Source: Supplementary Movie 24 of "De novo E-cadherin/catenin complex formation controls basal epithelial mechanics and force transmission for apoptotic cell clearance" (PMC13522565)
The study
The authors film the surface epithelium of living zebrafish embryos as it meets apoptotic cells, and test the role of E-cadherin and its catenin partners.

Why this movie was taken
To follow p120-catenin in epithelial cells near apoptotic cells. Host embryos express fluorescently tagged p120-catenin (GFP-tagged in the matching figure, about 5 hpf). Apoptotic cells, made in donor embryos by expressing Bax, carry a membrane marker and were transplanted in. Left: p120-catenin, purple (low) to yellow (high). Right: apparently the apoptotic-cell marker, grey. Top: view labelled "Interior"; bottom: "Reslice", a side view through the stack. In the matching figure, asterisks mark the apoptotic cell; the meaning of the yellow arrowhead is not stated. The clock runs from 00:00:00 to 00:07:23, read as h:min:s. Scale bars are unlabelled; the matching figure uses x 10 µm, z 5 µm.

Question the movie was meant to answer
Where is p120-catenin in the epithelial cells, and does its distribution change over time near apoptotic cells?

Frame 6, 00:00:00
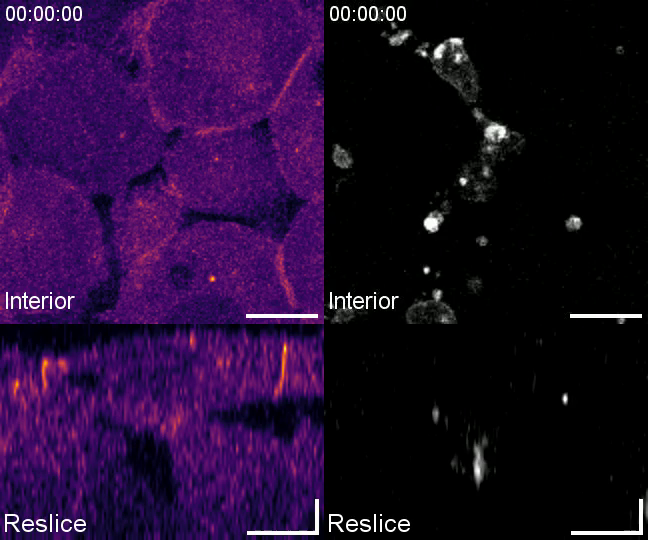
The surface epithelium of the early zebrafish embryo is a thin sheet of cells covering loosely packed deep cells and fluid-filled spaces. Its cells adhere through E-cadherin, and p120-catenin binds the cadherin tail just inside the membrane. In other cells this binding slows E-cadherin endocytosis and tunes Rho-family GTPases, so p120 links adhesion to actin remodelling. These epithelial cells are also known to engulf apoptotic neighbours, which requires their membranes to extend around the target. The experiment asks whether p120 redistributes where they meet dying cells.

At the start, p120 is concentrated at cell–cell contacts above a diffuse cytoplasmic pool. In the reslice it runs down a lateral contact as a continuous line through the surface layer, as expected for cadherin-based adhesion. In the interior plane, p120 lines some contacts only weakly, and cells elsewhere separate around p120-poor gaps, probably interstitial fluid.

The transplanted cells have already broken into bodies and fragments of varied size. Many lie in or beside these gaps, and the reslice places one deep in a gap and another near the base of the epithelium. No clear p120-rich cup surrounds any of them yet, so engulfment cannot be claimed from this frame.

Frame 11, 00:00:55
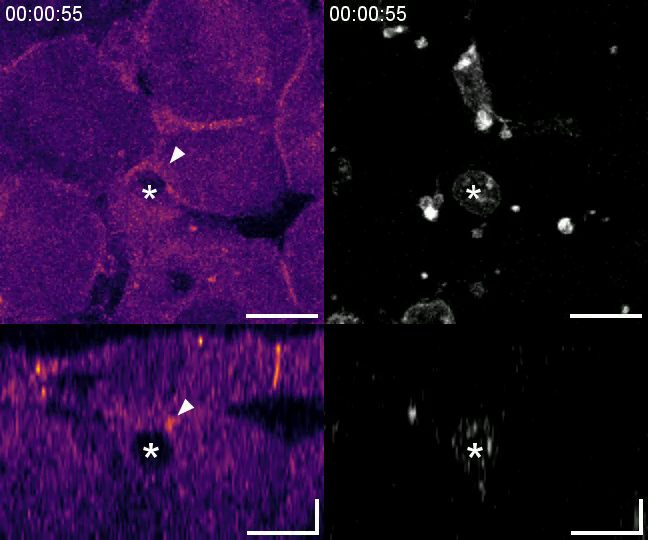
The host cells close in around one apoptotic body, and p120 gathers where they meet it. At 0 s this body sat in an irregular interstitial gap, strung to brighter fragments. By 55 s it is a separate, rounded body about 6 µm across, and in the reslice the gap has become a compact, round p120-poor space beneath the epithelium. At 27 s p120 around it was still close to cytoplasmic levels; by 55 s it forms a partial arc over one side, with a small, stronger focus at the upper edge of the space in the reslice.

The lateral junction in the surface layer persists, so this is a local change, with no sign that junctions are being dismantled to supply it. Probably host membrane is spreading over the target as an early phagocytic cup, with cadherin–p120 complexes accumulating at the contact. A host–host contact displaced by the target could look similar, and enclosure is not yet evident.

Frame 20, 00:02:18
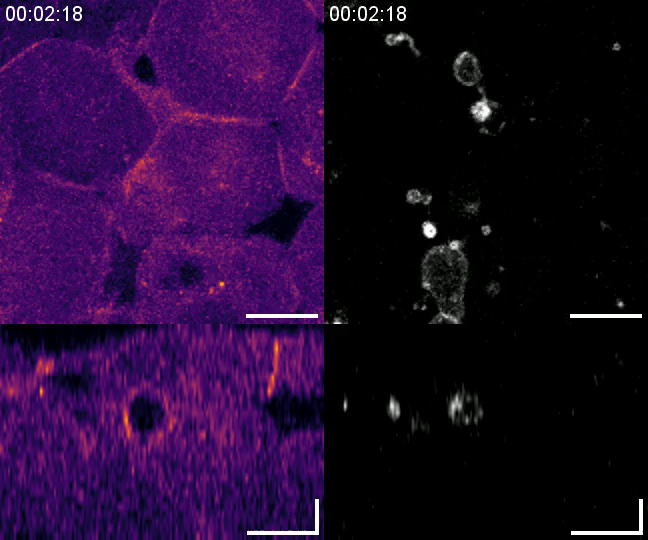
The host extends p120-rich membrane down both sides of the apoptotic body and under it, as a phagocytic cup would. In the reslice at 83 s p120 is strongest at the upper edge of the body, but a second band already runs along one lower flank. By 110 s it lines both sides and the underside, reaching about twice the cytoplasmic level on the flanks, while the top stays weak. At 138 s the rim is uneven, strongest on one flank and still weak over the top. Cadherin–p120 therefore seems to collect along the arms of the cup more than at its base against the epithelium. A cup fits this better than a displaced host–host contact, although one section cannot show whether it has sealed.

The body also rises about 5 µm, some 4 µm of it relative to the embryo surface, taking its marker with it, so its loss from the interior plane reflects movement, not digestion. It leaves a diffuse p120 patch there. Probably actin-driven host membrane is drawing it upward, with cadherin–p120 as a possible adhesive link. The neighbouring fluid gap gains no comparable rim and the lateral junction persists, which argues for recruitment specific to the target contact.

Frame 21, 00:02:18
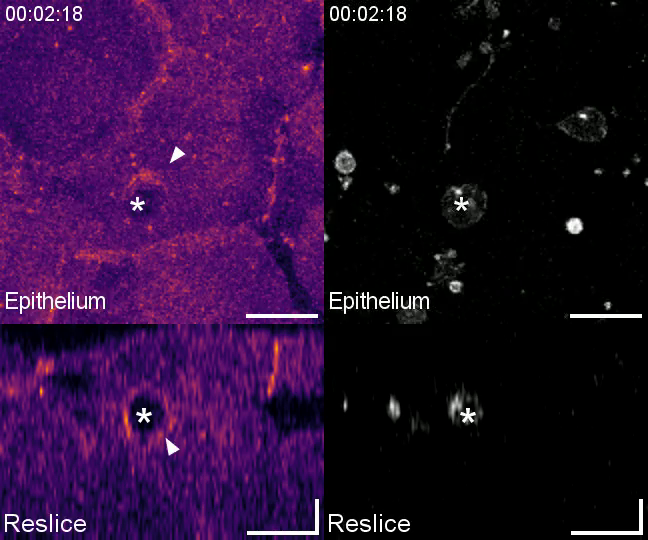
No time passes here: the clock and reslice stay at 138 s while the view moves up from the interior to the epithelial plane, so the difference is depth, not remodelling. The upper part of the apoptotic body now reaches epithelial level, with its marker outline intact, round and about 6 µm across, which supports the earlier reading that it moved up instead of being digested. Its centre still lies 1–3 µm deeper, so the p120-poor space looks small and faint in this section.

The body lies within what looks like the territory of a single epithelial cell, several micrometres from the p120-lined borders around it. That cell's cytoplasm carries more p120 signal than most of the large round deep cells, as did the wedge of cytoplasm that surrounded the body in the interior plane. The wedge was therefore probably an extension of the epithelium. This weakens the displaced host–host junction alternative and favours a pocket in one phagocyte's membrane. p120 is uneven here: a distinct arc hugs one side, with only scattered puncta elsewhere, matching the patchy rim in the reslice. Probably cadherin–catenin complexes cluster where adhesion to the target is strongest, though local membrane folding could also raise the signal. Whether the pocket has sealed remains unresolved.

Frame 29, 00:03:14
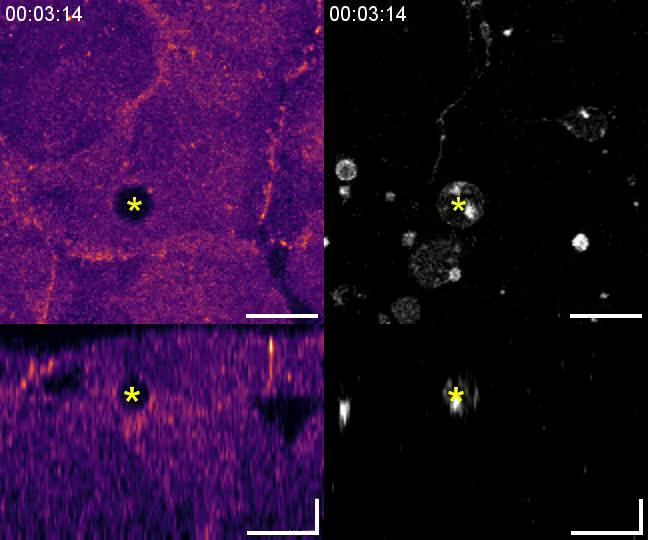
The host cell now loses its p120 rim around the apoptotic body, probably because the cup has closed and become a phagosome. The loss is stepwise: by 166 s the strong flank signal in the reslice has faded while an arc persists in the epithelial plane, and by 194 s the arc has gone too. What remains is a round, p120-free space set in even cytoplasm, with a diffuse p120 patch just beneath it, perhaps where the cup closed last.

The body also rises another 3 µm or so, but the rim is lost in both views, so a change of plane alone does not explain it. Its membrane marker stays round and intact, so digestion is not yet visible. The lateral junction keeps its p120, which argues against general bleaching or cadherin loss. Probably cadherin–catenin complexes are disassembled or removed from the new phagosome membrane once adhesion to the target is no longer needed. Sealing itself is inferred, not directly seen.

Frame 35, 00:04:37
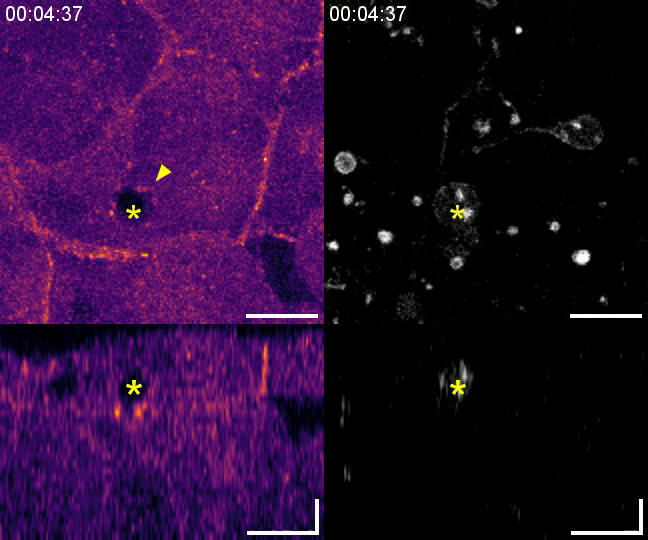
The host cell regains p120 around the apoptotic body, now as discrete clusters instead of a broad rim. At 221 s only small puncta sit near the body. By 249 s foci appear beneath it in the reslice, and by 277 s two strong ones flank its underside about 3 µm apart. Loss of the rim therefore cannot by itself be read as sealing, since p120 can return to the same contact.

The foci could be two cuts through a ring of adhesion at a cup still open below, or separate clusters left on a closed phagosome. p120-bearing vesicles nearby are also possible. They lie about level with the base of the epithelium, so contacts there with deep cells could contribute. The reslice now passes nearer the body's side than its middle, and the foci do not visibly converge, so closure is not shown.

The body rises only about 1 µm and keeps its membrane outline and bright internal clumps, so there is no clear digestion. In the epithelial view the p120-poor space shrinks and becomes irregular at 249 s, when the whole tissue shifts upward, and partly refills at 277 s when it settles back. This reflects a lower section, not phagosome shrinkage. The lateral junction keeps its p120 throughout.

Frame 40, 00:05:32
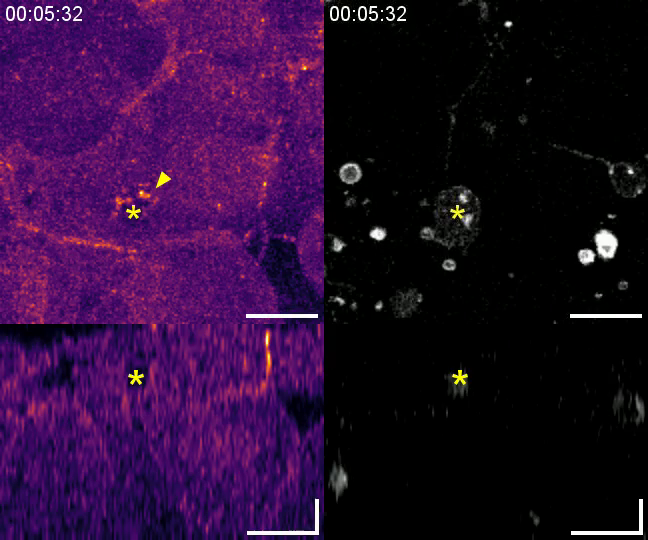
The host cell now holds p120 in a patchy crescent of small, bright clusters against the lower part of the apoptotic body. At 305 s weak puncta fringe the p120-poor space and stronger foci line one flank in the reslice. By 332 s the clusters form an arc about 5–6 µm across on one side, just inside the body's marker outline, while the reslice, which now cuts near the body's edge, shows no strong foci. The earlier pair of foci may have been a cut through a similarly uneven arc; no complete closing ring is seen.

The body shifts up 1–2 µm, but the epithelial surface and lateral junction rise similarly, so it gains little height within the host. The epithelial view therefore cuts lower through the body, which partly explains the vanishing p120-poor space and newly visible clusters. The donor-marker profile meanwhile broadens from about 6.5 to 8 µm and becomes egg-shaped, probably because a neighbouring membrane patch overlaps or joins it.

Cadherin–p120 may persist at a late cup margin or a closure site. In vertebrate cells p120 binding holds cadherin at the surface by limiting endocytosis (PMC11532153), so vesicles seem less likely but remain possible. The membrane marker persists, so digestion is still not evident.

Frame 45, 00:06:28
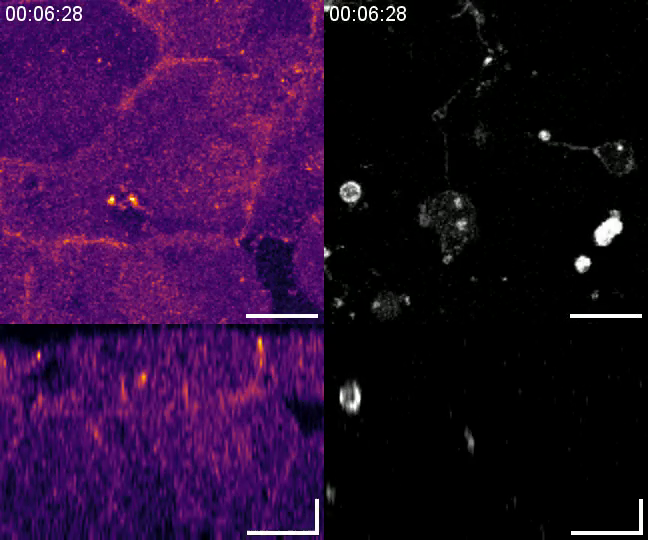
The host cell gathers its scattered p120 into two compact, brighter clusters against the apoptotic body. The patchy arc at 332 s becomes two main groups about 3.5 µm apart by 360 s and two strong foci about 3 µm apart by 388 s. The reslice also shows two spots at the body's edge, but they lie 1–2 µm to the side of these foci and some are shallower. They are probably other clusters on the target, so p120 is not confined to the pair. Probably small cadherin–catenin clusters are coalescing, perhaps pulled together by actin, while new complexes may also be added.

A thin donor-membrane strand still runs toward the body, and its end lies between the foci when the two channels are compared. If they share a depth, p120 may mark the neck of a cup held open around this tether, but p120-bearing vesicles or remnants on a closed phagosome remain possible. The foci scarcely converge, so closure is not shown.

The donor-marker profile, about 8 µm across, goes from egg-shaped to lobed as small neighbouring fragments come to abut it, perhaps packed in together. Its marker drops out of the reslice, which now grazes the body's edge, so this is not digestion.

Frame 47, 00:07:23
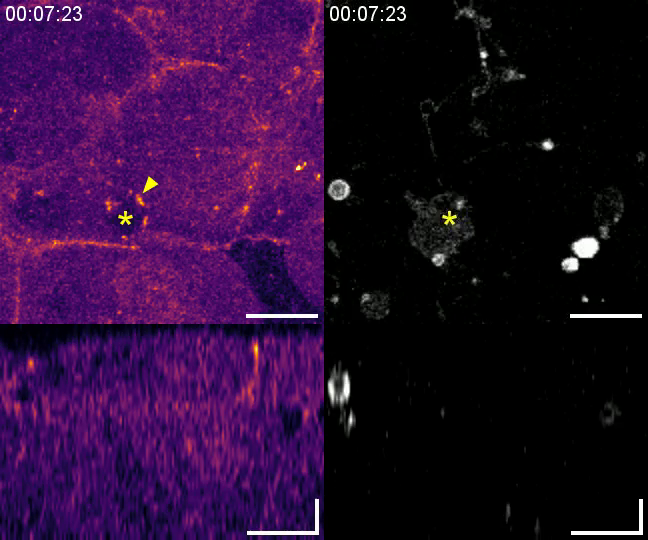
The host cell spreads its p120 back around the apoptotic body, so the two-focus arrangement was short-lived. At 415 s the focus on one side is already drawn out along the contact. By 443 s weaker, separate clusters fringe the p120-poor space on several sides, over about 5–6 µm, with no continuous rim. This weakens my last note's coalescence and cup-neck reading: a closing neck should narrow, and these clusters move apart. Probably cadherin–catenin clusters break up and re-form along the contact as adhesion and actin tension shift, though a changed section through a patchy cup could look similar. The reslice now misses the body, so the clusters' depth cannot be checked.

The donor-membrane strand fades short of the body at 415 and 443 s; whether it broke or left the plane is unclear. The donor-marker profile widens to about 9 µm and remains irregular with fragments attached, so nearby debris is probably overlapping or packing against the target. The marker persists, so digestion is still not evident. The lateral junction again keeps its p120. The movie ends showing transient, local p120 recruitment to the target contact, with sealing unresolved.

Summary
Surface epithelial cells of the early zebrafish embryo adhere through E-cadherin, with p120-catenin bound to its tail, and can also engulf dying neighbours. At 0 s, host p120 lies mainly at cell–cell contacts, and fragmented apoptotic cells sit in or near fluid gaps. By 55 s, the host has closed in around one body about 6 µm wide, with p120 in a partial arc. By 110–138 s, p120 lines the body's sides and underside in the reslice but stays weak over its top, as expected for the arms of a phagocytic cup, and the body has moved up to the epithelium. The rim is gone by 194 s. Clusters return from about 249 s, forming a crescent at 332 s, two foci at 388 s and scattered spots along the contact at 443 s. Lateral junctions keep their p120. The target's membrane marker persists, so digestion is not evident. Cup sealing is never directly seen, so complete engulfment is likely but unproven.

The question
Partly answered. p120 sits at host cell–cell junctions, in a diffuse cytoplasmic pool and, transiently, where the host meets the apoptotic body. Its distribution there changes: little at 27 s, an arc at 55 s, an uneven rim at 138 s, at most one small spot at 194 s, then clusters at 332 and 443 s. The 138 s reslice and 332 s epithelial view show recruitment best; the lateral junction is a useful internal comparison. The authors' annotation style switches at 194 s, just as the rim is lost, which may mark a new stage, but its meaning is not given. The movie cannot show whether p120 then marks an open cup, a sealed phagosome or nearby vesicles. The reslice stays in one place while the body drifts, cutting only its edge by about 332 s, so depth and position mix with time. One target without an E-cadherin or host-membrane label shows neither cause nor typical behaviour.

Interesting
1. p120 leaves the target contact around 194 s, then returns as clusters. Cadherin complexes may be lost from a broad adhesion and re-form at a late cup or sealing site. Moderately sure of the pattern, unsure of the cause. Test: image E-cadherin, p120, actin and host membrane together, with an extracellular dye to time sealing.

2. The body moves about 5 µm upward, some 4 µm relative to the embryo surface, while the p120 rim forms (55–138 s). The host may pull it in, though tissue flow could contribute. Fairly sure it moves, unsure why. Test: track it against neighbouring junctions and inert beads, with and without Arp2/3 or myosin inhibition.

3. Thin donor-membrane strands over 10 µm long run toward apoptotic bodies (194 and 332 s). They may resemble the beads-on-a-string protrusions of apoptotic monocytes (PMC4490561), or be retraction fibres. Sure they exist, unsure that they are continuous with the bodies or affect uptake. Test: fast volumetric imaging and laser cutting, then compare uptake times.

